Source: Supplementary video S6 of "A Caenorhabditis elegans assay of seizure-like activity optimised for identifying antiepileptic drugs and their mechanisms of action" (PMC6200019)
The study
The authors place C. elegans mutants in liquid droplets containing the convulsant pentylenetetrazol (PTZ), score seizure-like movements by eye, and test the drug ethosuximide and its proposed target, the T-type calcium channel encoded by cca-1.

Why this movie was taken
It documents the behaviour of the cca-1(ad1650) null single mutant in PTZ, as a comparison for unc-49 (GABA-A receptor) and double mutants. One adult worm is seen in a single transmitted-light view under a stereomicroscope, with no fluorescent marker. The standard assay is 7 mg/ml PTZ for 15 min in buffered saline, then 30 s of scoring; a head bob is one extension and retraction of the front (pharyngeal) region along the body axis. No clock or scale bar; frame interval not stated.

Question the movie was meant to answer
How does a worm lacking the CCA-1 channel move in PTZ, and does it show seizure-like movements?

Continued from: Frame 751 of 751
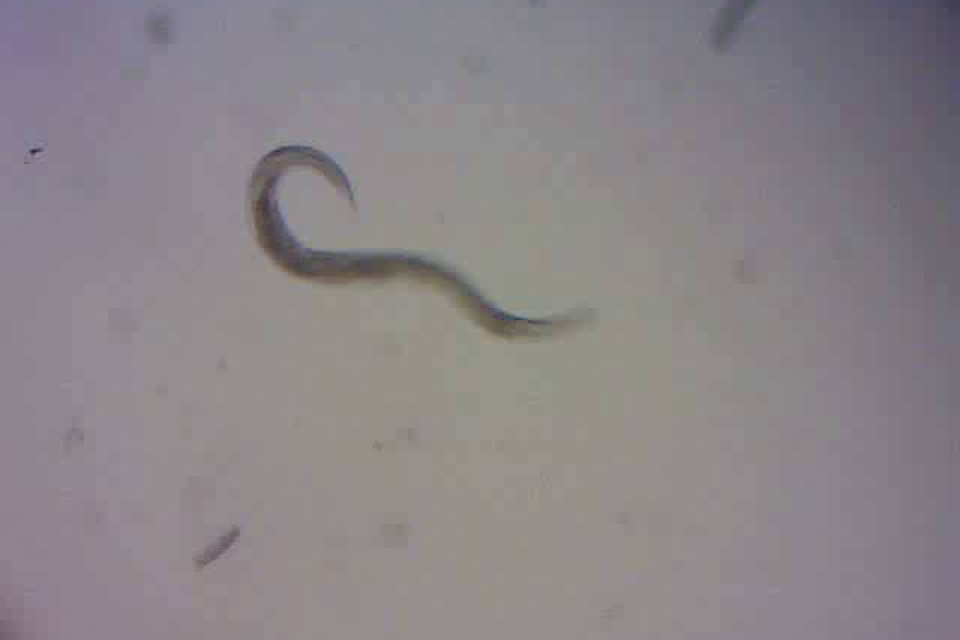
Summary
In *C. elegans*, cholinergic motor neurons contract muscle on one side while GABA, acting through UNC-49, relaxes the other; passing this pattern along the body produces swimming. This worm, probably a cca-1 null in PTZ, bent to both sides throughout. A tight tail loop at frame 1 stayed closed for about 40 frames and opened into a deep tail bend still held at frame 79. From about frame 100 the head alternated every 24–30 frames, partly hidden when the worm rolled near frame 173, and by frames 233–289 head-to-tail waves repeated about every 28 frames, at first reaching the tail. From about frame 285 to 540 the waves faded near the midbody and the rear stayed almost still, while the head paused around frames 309–346 and its cycles lengthened to about 43–70 frames, with a partial stroke near frame 475. A faster spell of about 32–35 frames per cycle followed by frame 621. From about frame 675 the waves reversed and ran tail to head, forming a coil by frame 697 and a tail loop that had opened by frame 751. Transmitters and channels were not measured.

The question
The movie answers partly. The worm shows coordinated but uneven swimming with deep, transient coils. Frames 1–79 show that the coil releases, frames 233–289 show travelling bends and rhythm, frames 309–551 show pauses, slowing and a nearly still rear, and frames 675–751 show backward waves with working rear muscle. The pharyngeal end shows no clear, repeated axial extension and retraction, and the shortened outlines near frames 147, 173–187, 593 and 630 are best explained by the head folding along the line of view. I therefore found no scorable head bobs, sustained convulsion or paralysis. Small bobs, or bobs hidden by the folds and blur, cannot be excluded. In other work wild-type worms did not convulse in PTZ (PMC7443342), so lack of convulsion alone says little about CCA-1. One worm of inferred genotype, without identified wild-type, no-PTZ or unc-49 controls, cannot show what CCA-1 loss or PTZ contributes.

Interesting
1. During forward swimming from about frame 285 to 540, bends fade before the rear third, which then bends deeply once waves start from the tail. Forward coupling along the body may fail while rear muscle stays able to contract. PTZ-treated mutants that head-bob can have a paralysed posterior (PMC7443342), so this might be a milder form. Confidence is moderate for the pattern, low for the cause. Compare rear curvature in wild type and cca-1 with and without PTZ, and image B-type motor neurons.

2. The swimming rhythm varies, with matching head bends about 25 to 70 frames apart, and some deep hooks build slowly or are held, then release within a few frames (near frames 400, 650 and 740). Excitation may linger on one side until a threshold, perhaps set by stretch feedback, triggers the switch, as in relaxation-oscillator models (PMC8560089). Confidence is high for the timing, low to moderate for the mechanism. Image calcium in motor neurons and muscle, and restore CCA-1 in each tissue.

3. Waves change direction at about frame 675, suggesting a handover from forward to backward circuits, which use different oscillators (PMC5780044). Confidence is fairly high for the reversal, because the pale pharyngeal region and the tail spike mark the two ends, and low for its trigger. Image A- and B-type motor neurons through the switch.

